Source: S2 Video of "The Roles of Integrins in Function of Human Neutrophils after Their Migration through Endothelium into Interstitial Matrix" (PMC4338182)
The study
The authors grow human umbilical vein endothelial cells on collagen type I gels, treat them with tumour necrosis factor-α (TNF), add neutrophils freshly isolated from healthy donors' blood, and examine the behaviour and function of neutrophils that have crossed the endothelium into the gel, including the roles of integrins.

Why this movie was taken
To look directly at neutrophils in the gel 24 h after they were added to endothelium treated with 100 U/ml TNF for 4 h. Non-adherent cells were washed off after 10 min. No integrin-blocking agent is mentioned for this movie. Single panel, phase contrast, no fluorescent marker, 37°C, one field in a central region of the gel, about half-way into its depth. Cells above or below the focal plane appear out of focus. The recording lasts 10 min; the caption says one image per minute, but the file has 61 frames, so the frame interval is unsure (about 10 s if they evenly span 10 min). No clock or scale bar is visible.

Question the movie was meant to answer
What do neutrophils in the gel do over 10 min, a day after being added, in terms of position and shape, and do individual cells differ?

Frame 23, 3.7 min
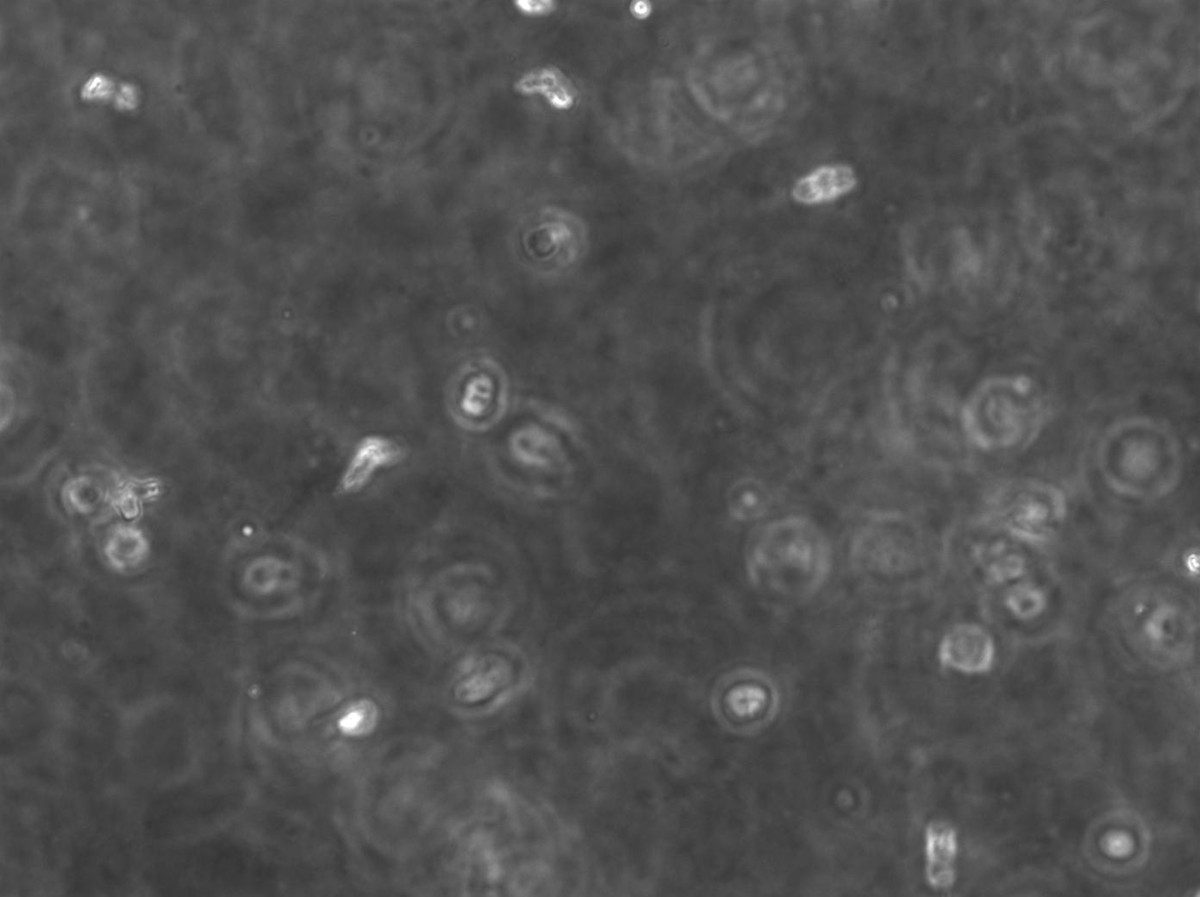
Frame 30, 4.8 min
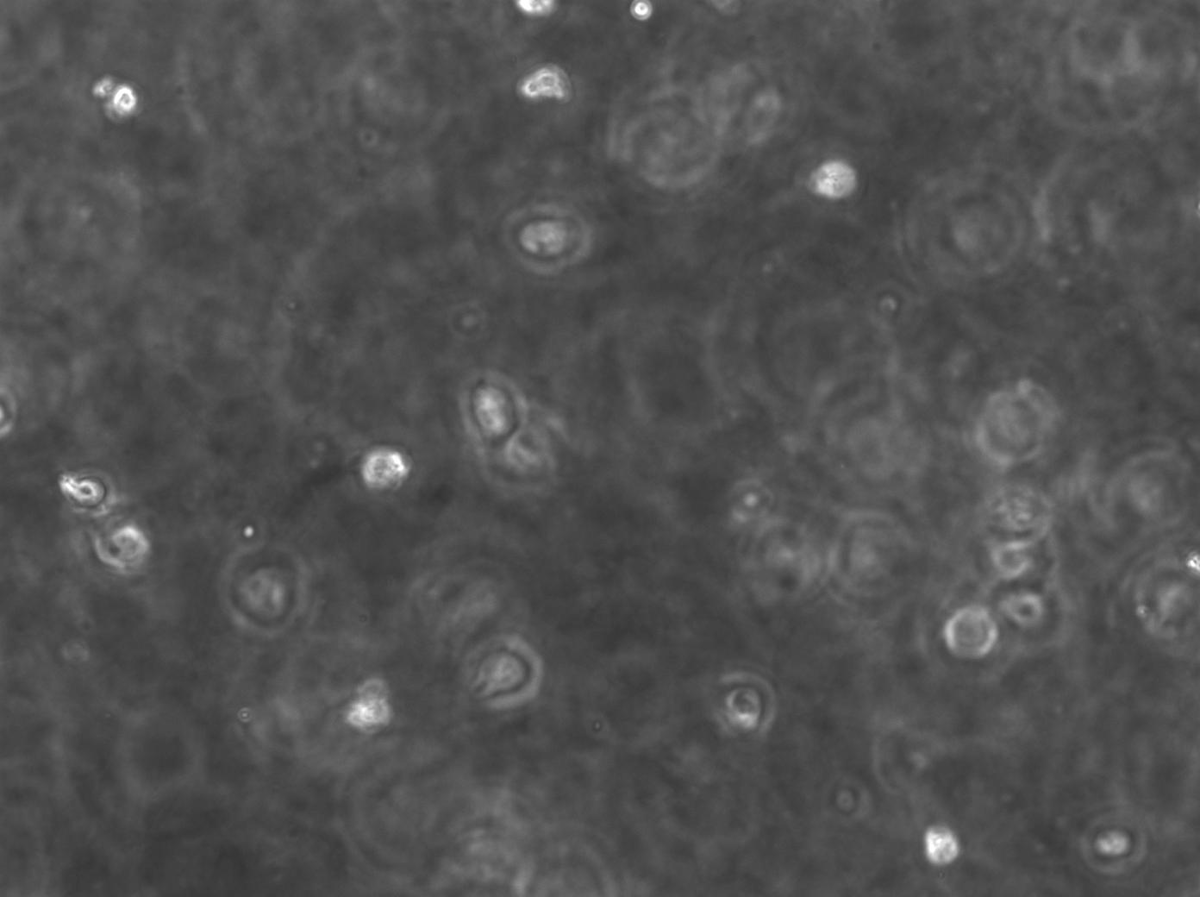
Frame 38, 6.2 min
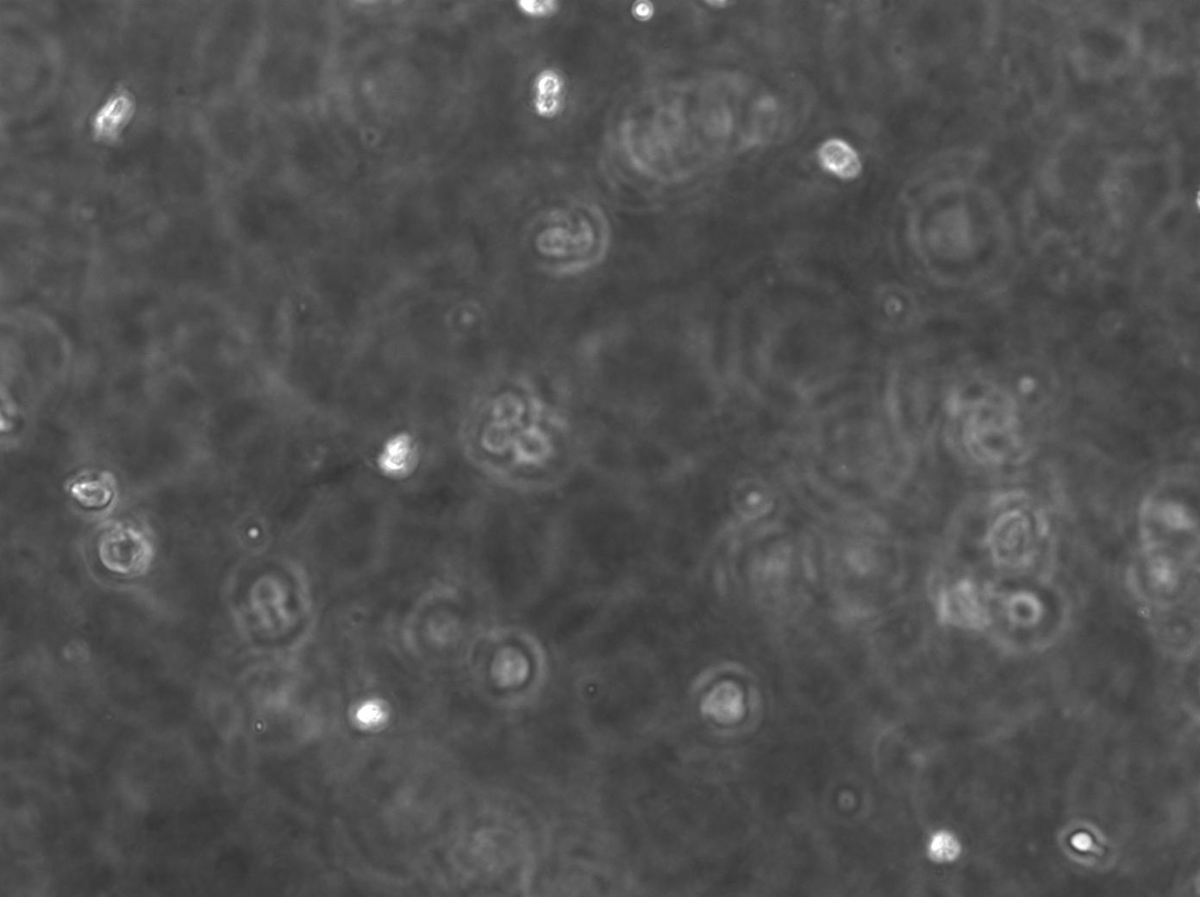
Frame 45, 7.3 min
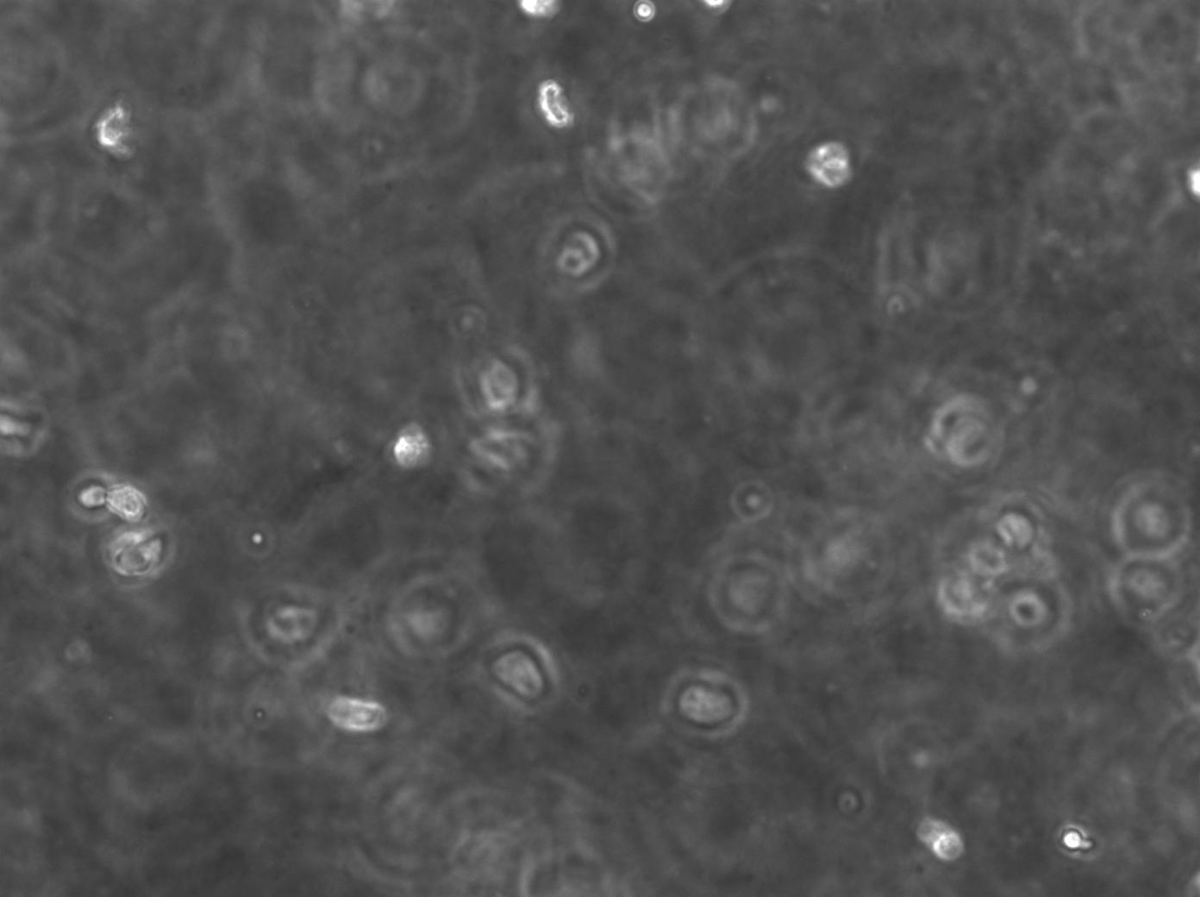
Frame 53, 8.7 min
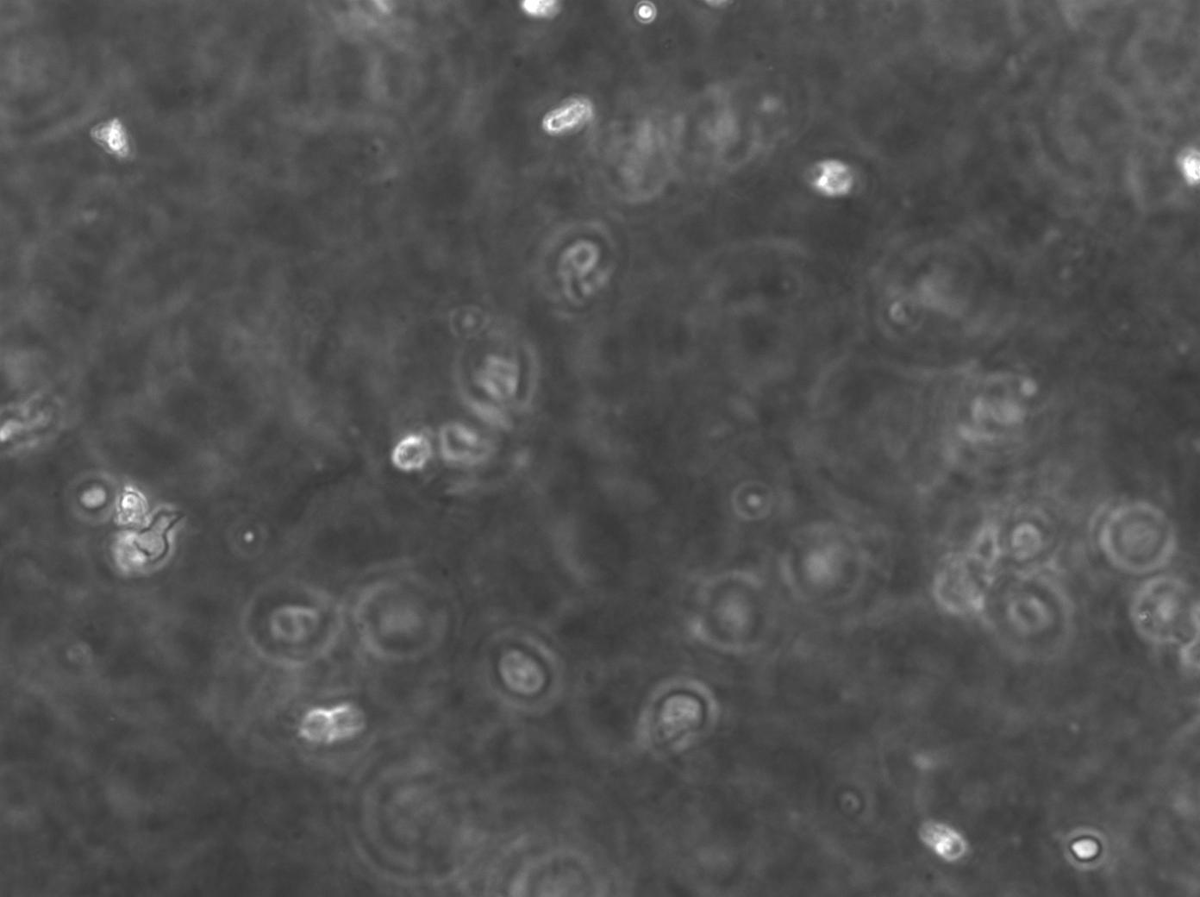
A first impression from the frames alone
A faint dark streak persists behind the turning neutrophil, apparently along its own path. Seen: from about 3.3-4 min a narrow, slanted dark band is visible in the close-ups on the side the cell came from, roughly following its earlier route. It remains to 10 min while the cell is stalled at its far end, and when the cell moves again near 9.3 min it heads back toward this side. Notes and background do not mention it. Inference: it could be a channel of lower collagen density, a region of compacted or digested fibres, or a deposited membrane or extracellular trail. Known: phase contrast reports local refractive index and neutrophils carry matrix-degrading enzymes, though they can migrate in collagen without proteolysis. A lasting track could bias reversal and following by other cells. Caveat: a dark patch is already present near here at 0 min beside the ringed neighbour, so the streak may predate the cell or be out-of-focus structure.

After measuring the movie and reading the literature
Dark neutrophil trail is a microscope blemish
The dark streak that seems to trail behind a crawling neutrophil is most likely a fixed mark in the microscope image: part of it is there before the cell arrives, and the same mark sits at nearly the same pixels in another of the paper's movies.

A neutrophil crawling through collagen could leave a mark: a tunnel, disturbed fibres or shed membrane. The first reader saw a dark, slanted band on the side one neutrophil had come from and asked whether it was such a track.

The band is real in the pixels: bent, about 85 px long and 9-17% darker than its surround late in the movie. But the cell did not make it. Its upper limb is there in 4 of 4 sampled frames from 1 to 10, as dark as later, before the cell reaches it. The lower limb is hidden under bright cells until about frame 19, so whether it predates them cannot be tested; it is dark once uncovered and stays so. The path runs roughly 15-25 px to one side. A second dark patch off the path is also there from frame 1. The trail's apparent growth is mostly an uncovering.

The same bent streak and partner patch occur at nearly the same camera pixels in the 48 h movie, so in 2 of 3 movies. The 24 h mask fits the 48 h movie better at zero shift than at any of 5,612 other shifts; the 1 h z-stack shows no match. The 48 h gel drifts about 37 px. The patch ignores that drift, whereas a control particle sharpens when drift is corrected.

Some measurements are less clean. The streak's two limbs fit best at 0.375-0.625 of the gel drift, neither fixed nor fully moving; the upper-limb kymograph slants; mask overlap is only 0.37 and positions differ by about 10 px. A bright cell slides over the streak in that movie, and I infer that its halo causes this. The contrast in the 24 h movie also fades late as halos approach.

The best explanation is a blemish in the fixed optics or camera (about 96%). Seen: early presence and recurrence at the same pixels. Untested: where the mark physically sits, since no blank image is available. A dish mark or old gel structure is a weak rival.

The source paper uses these movies for motile fraction and speed and does not mention trails in the passages read; none of its eight figures shows the gel interior. Published neutrophil trails are detached uropods seen with dye, and fixed shading and dust are known imaging problems. This streak should not be used to argue that neutrophils reverse or follow along tracks.

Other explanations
Channel, digested or compacted collagen left by this cell: about 0.01. Against: upper limb present before the cell reached it; same shape and partner patch in S3. Membrane or vesicle trail: about 0.01; same objections; published trails are detached uropods seen with a fluorescent dye. Out-of-focus dish mark or older gel structure: about 0.02; would explain early presence, and the partial drift of the limb in S3 is in its favour, but the partner patch does not move with the gel and the same structure would have to be repositioned to about 10 px in two recordings. Halo of the ringed neighbour: about 0; the neighbour leaves and the streak stays.

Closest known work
PMC5472168 (BaSiC; opened): models position-fixed multiplicative shading in microscope images and names dust as a common artefact; same kind of problem, different data and mostly fluorescence. PMC7806483 (neutrophil-derived trails; opened): real trails are detached uropods of dye-stained neutrophils on fibronectin; ours precedes the cell and recurs in another movie. PMC4338182 (source; opened): no mention. PMC4320071 and PMC3526591 (3-D collagen migration; search list only, not opened). Nothing is left as new.

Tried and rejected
Registered early-minus-late subtraction in S2: dominated by the cell covering the lower limb, uninformative there. S2 drift of about 6 px is too small to separate gel-fixed from camera-fixed. Window correlation and template matching between movies: moderate (zero-shift r 0.45 streak, 0.37 patch), with several streak shifts at or near the search edge. Drift-fraction scan: clear for the patch, intermediate for both limbs.

